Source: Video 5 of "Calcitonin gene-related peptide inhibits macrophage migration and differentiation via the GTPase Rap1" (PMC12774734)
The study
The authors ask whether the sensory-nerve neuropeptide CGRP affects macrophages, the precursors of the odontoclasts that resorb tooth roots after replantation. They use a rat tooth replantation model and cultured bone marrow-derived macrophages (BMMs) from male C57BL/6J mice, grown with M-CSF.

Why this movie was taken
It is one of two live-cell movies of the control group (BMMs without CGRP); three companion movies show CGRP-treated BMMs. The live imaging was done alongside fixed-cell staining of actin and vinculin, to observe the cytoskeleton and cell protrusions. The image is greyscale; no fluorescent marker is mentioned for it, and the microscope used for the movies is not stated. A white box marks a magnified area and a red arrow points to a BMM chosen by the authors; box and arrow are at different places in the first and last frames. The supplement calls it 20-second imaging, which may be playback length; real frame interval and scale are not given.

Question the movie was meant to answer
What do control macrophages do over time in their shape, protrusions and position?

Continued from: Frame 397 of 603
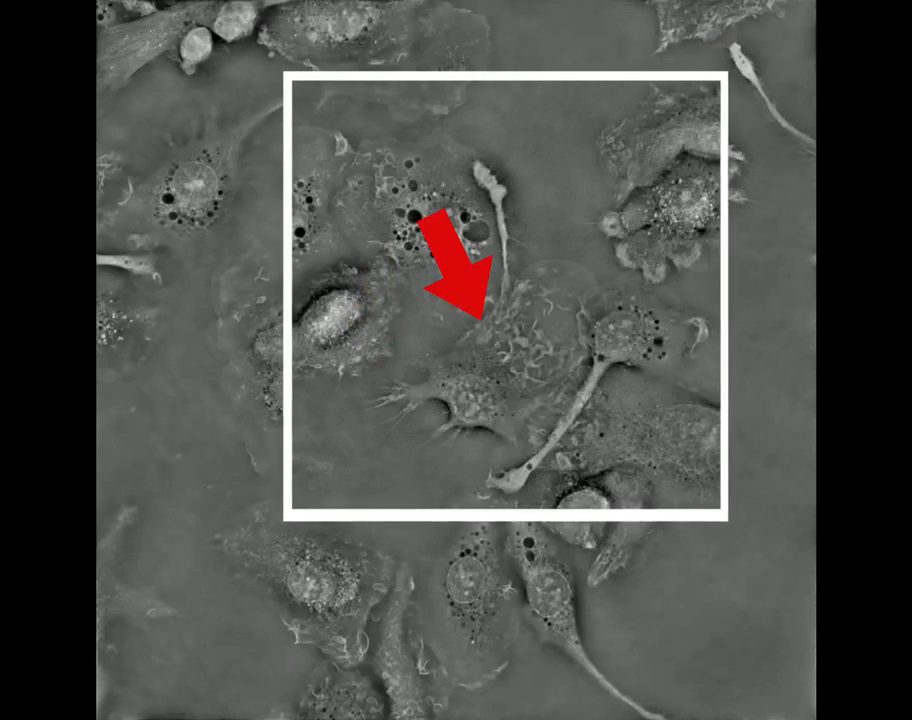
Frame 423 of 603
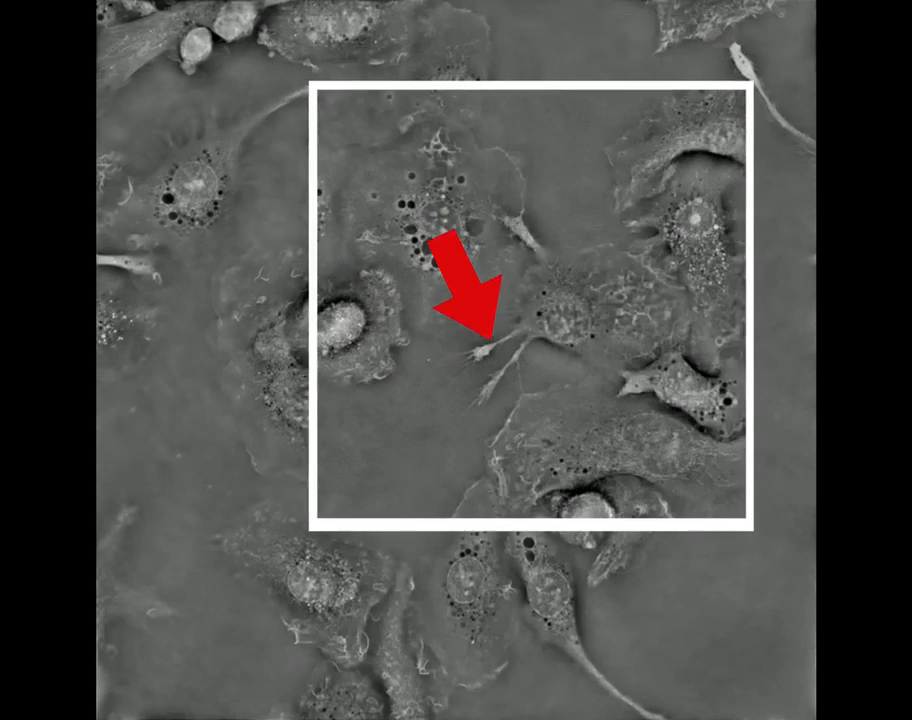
The arrowed macrophage keeps crawling along its reversed course, and its rear now follows. The nucleus advances by nearly three of its own diameters into the space the lamella had covered, while a thin, ridged sheet spreads further toward the box-edge cell. Behind it, the spiky rear becomes two strands with frayed tips, which have themselves moved forward. Myosin tension is probably peeling weaker adhesions away while the strands trail from those that hold. The older tail also shortens: its tip slides toward the body by rather more than one nuclear diameter, leaving a thin line of membrane near its former place, so its hold on the substrate gives way at least in part. A few small dark vacuoles lie near the nucleus, still little evidence of macropinocytosis.

The spindle-shaped neighbour pulls in most of its long tail as it moves away, and the flat cell below spreads a ruffled lamella into the vacated substrate; crowding or contact could contribute, but this is unproven. The oval cell's thick centre becomes more compact, still without visible division. These changes come in one jump after a hold.

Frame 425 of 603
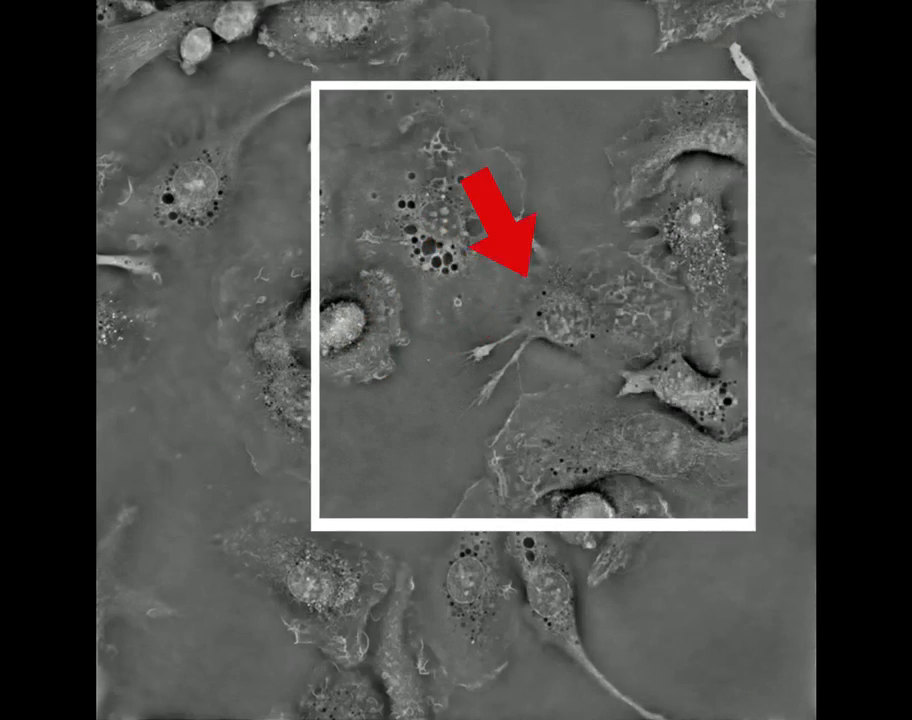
The macrophages do not visibly change over this interval. The migrating cell keeps the same nucleated body, ridged sheet and two frayed rear strands, so this is probably one recorded time point held on screen. It cannot show whether the strands are resisting or yielding to tension.

The shifted arrow uncovers more of the vacuolated neighbour, while hiding most of the migrating cell's shortened older tail. Roughly a dozen dark vacuoles of mixed size crowd one side of that neighbour's nucleus, several of the larger ones pressed close together, and a bigger, paler one lies on the opposite side. In macrophages generally, macropinosomes move inward and collect near the nucleus, where they fuse and shrink. This crowding fits that route, but a still view shows neither fusion nor uptake. The vacuoles were covered before, so they should not be counted as newly formed.

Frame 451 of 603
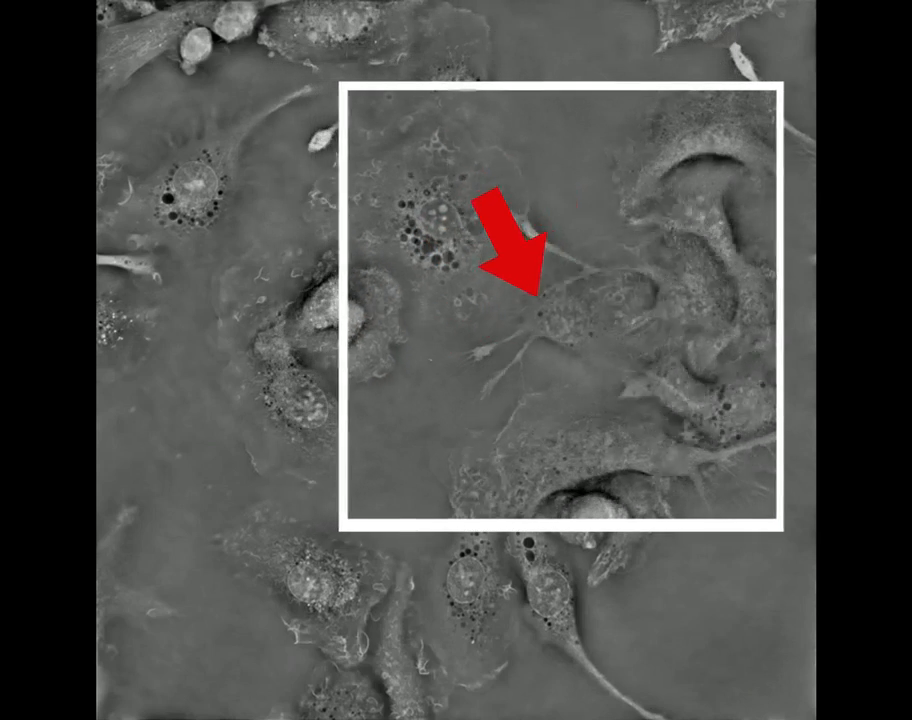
The arrowed macrophage is probably advancing again toward its box-edge neighbour, but two recorded moments seem to be blended here, because old details throughout the boxed area fade together while new shapes overlie them. The frayed rear strands and the neighbour's vacuoles keep their positions at lower contrast, so their fading shows neither detachment nor vacuole shrinkage.

Among the newer shapes, a concave margin ahead of the old nucleus encloses a rounded space, probably the new rear edge of a body that has moved on. A long, thin strand joins it through a branch point to the older tail's bulb. The bulb, which slid toward the body in the last step, has now barely moved, so it has probably caught again and actomyosin tension is stretching the tail between it and the departing body.

The box-edge cell appears to gather into thick, curved folds, and the flat cell below seems to extend a tapered process with fine side fibres. Both need an unblended view, as does any cell contact. The nucleus and bulb uncovered beside the box belong to the unchanging surroundings.

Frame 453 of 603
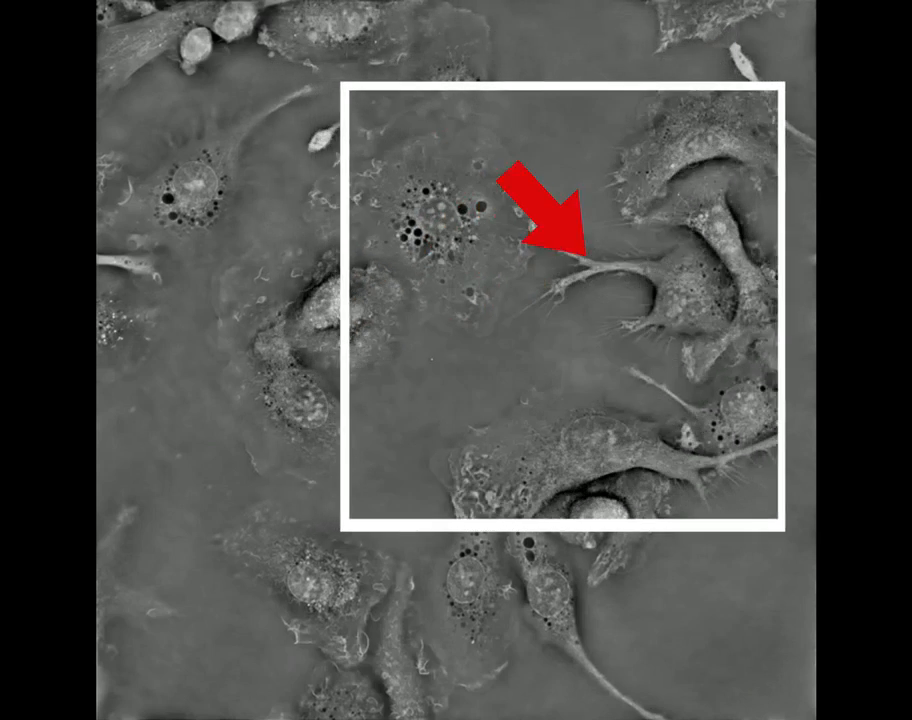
The arrowed macrophage has pulled its body well forward, up against the box-edge cell, and collapsed its broad lamella into a compact, granular shape. With the blending gone, the older rear strands have gone too, and a thick forked tail and a short spiky corner now flank a deep concave margin, as expected where actomyosin tension bows the edge between two holding points. Fine parallel fibres lie on the vacated substrate, probably membrane left on adhesions as myosin tension drew the rear in. The arrow hides whether one tail arm still reaches the old bulb.

Small dark vacuoles crowd the side facing the neighbour, consistent with endosomes, but their origin is not shown. That neighbour is now a thick strap with a splayed lower foot; a dark cleft follows their border, so they are closely apposed without proven adhesion or fusion.

The vacuolated neighbour redistributes its vacuoles, with two large ones now opposite the main cluster. Below, one cell narrows its process to a thin tail, while the flat cell's fibre-bearing process is confirmed.

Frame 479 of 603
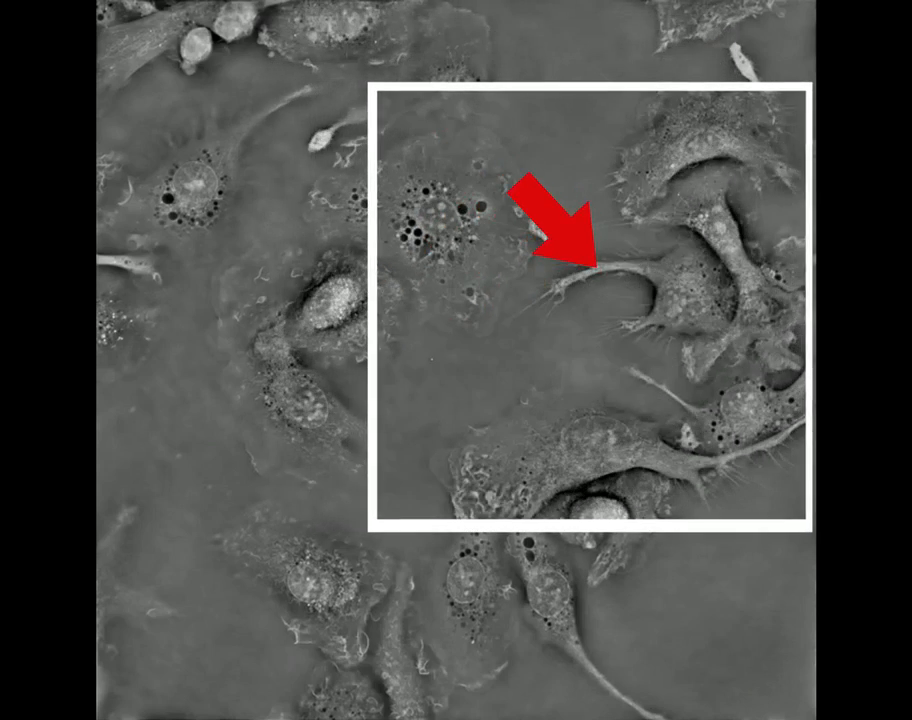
The macrophages do not visibly change over this interval. The migrating cell keeps its compact body, deep concave margin, forked tail and fine fibres, so this is probably one recorded time point held on screen, and it cannot show whether the tail is yielding or holding.

The shifting arrow does help with the question left open last time. The upper tail arm points toward the old bulb, and the bulb sits in its former place just beyond the covered stretch. The two are probably still joined, which would mean the cell body has moved far while that adhesion persists, although the join itself stays hidden.

The shifted box also uncovers more of the neighbours. The strap-like cell's foot ends in broad, folded lobes, and the lower vacuolated cell has dark vacuoles on both sides of its nucleus. Neither is new growth or uptake. The thick oval cell now exposed outside the box belongs to the unchanging surroundings, so it has not contracted again.

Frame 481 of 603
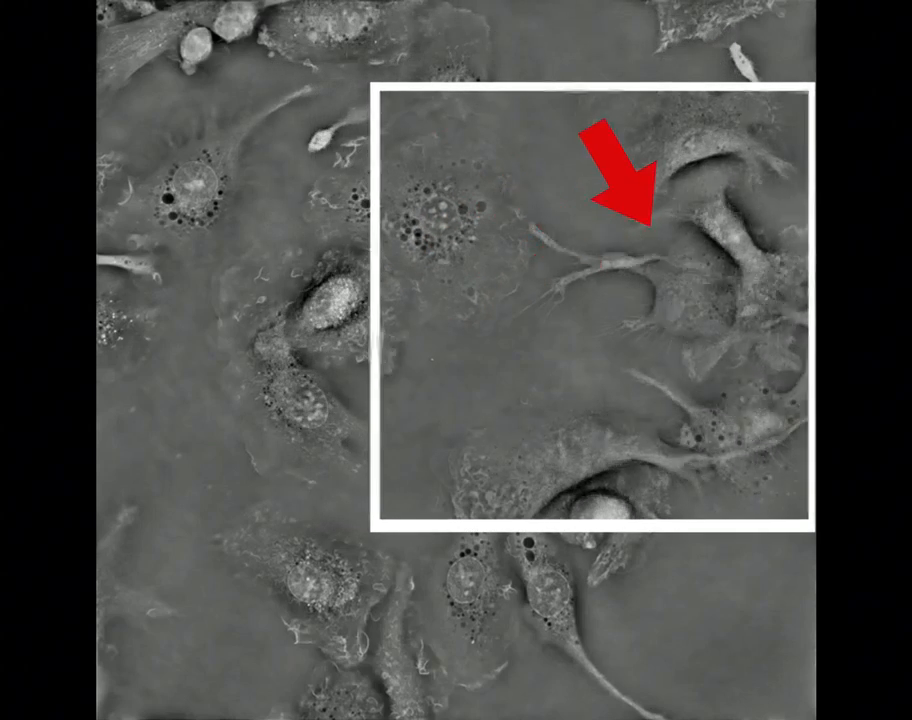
The arrowed macrophage was still tethered at the recorded moment that is now fading: with the arrow moved, the upper tail arm runs unbroken from the fork to the bulb near the vacuolated neighbour. This supports the join I could only infer last time, so the bulb's hold has probably outlasted the body's latest advance while weaker rear contacts let go. It is probably a recent hold rather than one fixed anchor, since the same tail end slid forward before it stopped there.

Two recorded moments again appear blended, since the body's granules and the neighbours' vacuoles turn pale without moving. That fading shows neither thinning nor vacuole loss. Among the overlying shapes, a thicker, spindle-like stretch begins at the tail's fork. It is probably a second, newer tail position laid over the old one, so it does not show cytoplasm gathering there.

The strap-like neighbour keeps a strong outline, with more granular material beside its lower part, perhaps a new spread margin. A dense patch over the lower vacuolated cell may be its body thickening or shifting. These changes need an unblended view.

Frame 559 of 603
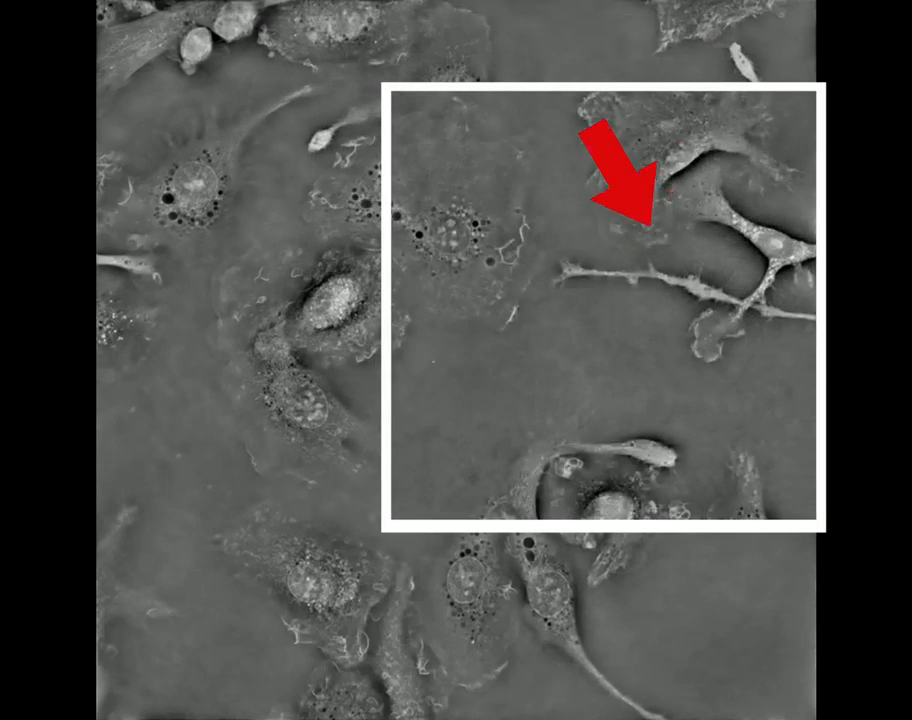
The arrowed macrophage has probably crawled out of view past its box-edge neighbour, leaving a thin strand that runs out at the edge of the imaged field. First its tail end gives way: the distant bulb and fork vanish and a spiky tip sits near the former fork. The strand then kinks, and next straightens and reaches back toward the vacuolated cell by about one nuclear diameter. Straightening explains only part of this gain, so the strand can probably regrow by actin assembly, not just retract, although its link to the body is hidden and it could also be paid out from there.

The strap-like neighbour narrows around a clear nucleus and sends a process across the strand, ending in a thin ruffled lobe. They overlap, but adhesion is unproven. The macrophage above spreads a ruffled lamella. The lower vacuolated cell moves away, and the flat cell draws its long process into a blunt, curved stalk. The other vacuolated cell again gathers fewer, larger vacuoles, consistent with fusion. Three jumps separate these states.

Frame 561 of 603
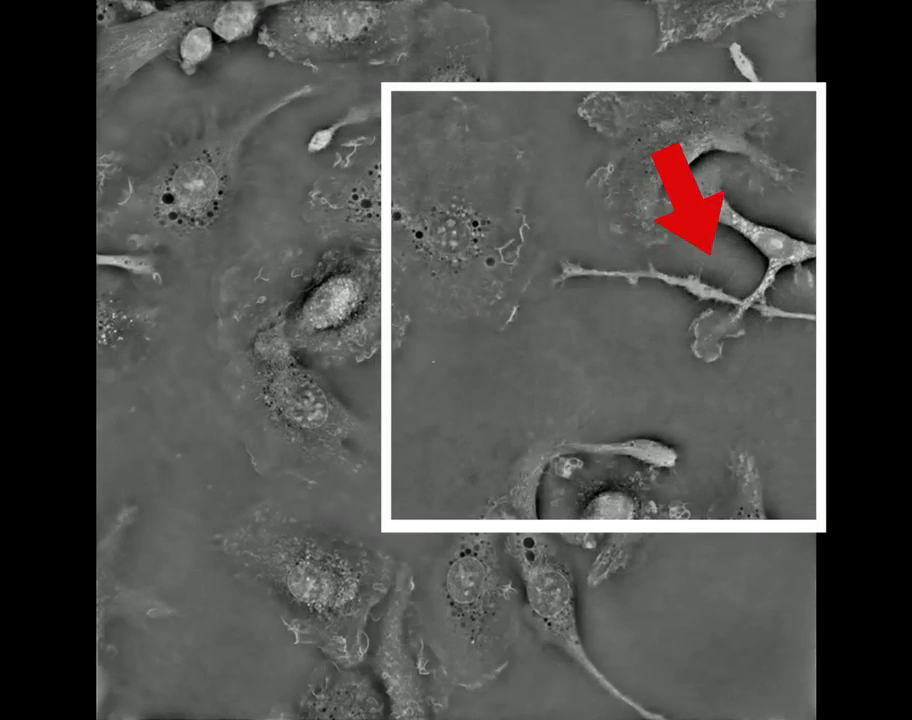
The macrophages do not visibly change over this interval. The strand left by the migrating cell keeps its splayed tip, side spikes and thicker middle, and the strap-like neighbour keeps its process and thin ruffled lobe. This is probably one recorded time point held on screen, so it cannot show whether the strand is still growing, holding or being pulled in.

The shifted arrow uncovers more of the macrophage above. Its thin margin reaches further toward the strand than could be seen before, with a curved ruffle at its side, faint ruffled patches and a few small dark vacuoles. This fits the spreading lamella described last time, but it is not new growth. Some of the lower patches could instead belong to the strap-like neighbour, whose upper process fans out toward the same place. The arrow now hides part of that meeting zone, so contact between the two cells remains unproven.

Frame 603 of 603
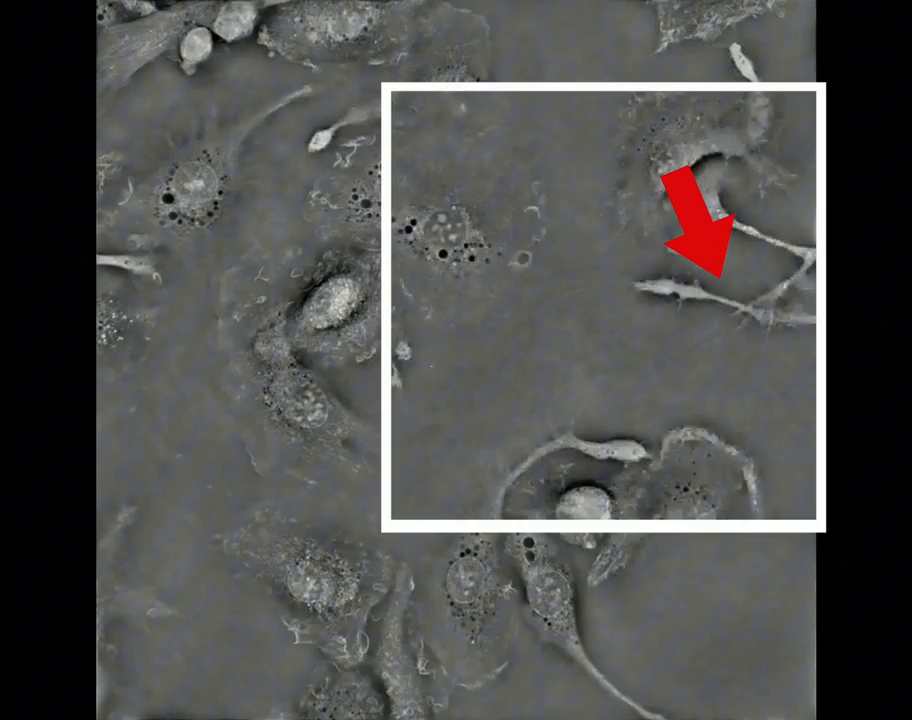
The migrating macrophage's strand is now being pulled back in. In two jumps it loses about a third of its visible length and its outer part thickens, as expected if actomyosin tension gathers membrane and cytoplasm. Fine fibres reach past the tip after the first jump, probably held by remaining adhesions. The earlier regrowth was therefore temporary, though the strand's link to the body is still out of view.

The strap-like neighbour first withdraws its ruffled lobe into a short foot, then its nucleated body leaves the box, trailing thinner processes. The macrophage above loses part of its thin margin. Below, a vacuole-bearing cell spreads a lamella with a thick, ruffled rim up to the blunt stalk; contact is unproven. The other vacuolated cell crowds large vacuoles together, then shows fewer, smaller ones, fitting fusion and shrinkage.

Overall, these control macrophages stay mobile: they spread, contract, switch fronts and release their rears unevenly. Without timing, this gives no speed, and it cannot show what CGRP changes.

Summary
Macrophages migrate by coupling actin-driven protrusion to adhesion and myosin contraction, and here protrusion often outruns rear release. Times are frame numbers only, because the movie holds each recorded moment for about 30 frames and the real interval is unknown.

The arrowed control macrophage begins elongated (frame 1), advances its body while its tail end pulls in (77), then re-spreads (93) and flattens in place (169), building a broad lamella by 183. It crawls by 259, turns by 273 and stretches a long tail by 333. By 391 it draws its body up into the former lamella and compacts, leaving probable retraction fibres on one flank. By 397 it reverses, making that flank its front, and moves nearly three nuclear diameters in the next step (423). It then lies against its box-edge neighbour (453), still joined to a distant tail bulb (481). By 559 that tail end has let go and the body has probably left view; its strand regrows temporarily, then shortens by 603.

Neighbours protrude and withdraw independently, while one repeatedly changes its vacuole sizes. Actin, myosin and adhesions are inferred, not imaged.

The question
Partly answered. Control macrophages change shape repeatedly, alternating broad lamellae (183, 259, 397) with compact bodies (391, 453). They form ruffles, spikes and long forked tails (333, 391), and retract or regrow processes (559, 603). The arrowed cell changes position substantially, but not in one direction: its nucleus covers roughly 16 of its own diameters between frames 1 and 425 yet ends only about 5 from its start. Its steps range from almost none (93–183) to about three diameters (273–333, 423).

Only boxed cells are updated; the surroundings are a still, matching the second recorded moment, and cannot be scored as immobile. Missing timing and scale prevent any absolute speed or protrusion lifetime. Identity across jumps relies on the arrow, and the body is lost by 559. One control movie cannot show what CGRP does.

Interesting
1. Vacuoles in one neighbour cycle between few large and many small (169, 183, 273, 391, 453, 603). This could be macropinosome uptake, fusion and shrinkage. The size changes are clear, though the arrow often hides part of the cell; the mechanism is uncertain. Test with pulsed fluorescent dextran, using EIPA to inhibit uptake and PIKfyve inhibition to probe shrinkage, since its lipid product activates ion channels that help macropinosomes shrink (PMC9630563).

2. The tail end slips and catches rather than holding or letting go once. It slides about a nuclear diameter (391), barely moves (397), slides again (423), holds during a long advance (453–481), then releases, and the strand regrows (559). Adhesions that slip and re-form may let the cell reverse without losing its rear. I am fairly confident of the sliding and the tether, less so of the regrowth, since its link to the body is hidden. Image vinculin and LifeAct live, with and without blebbistatin.

3. A spherical cell stays rounded while neighbours curve around it (391, 453, 603). They could be probing a dying cell before engulfment, or simply passing a loosely attached one. Confidence is low: no engulfment is seen. Test with annexin V, a viability dye and pHrodo-labelled target cells.

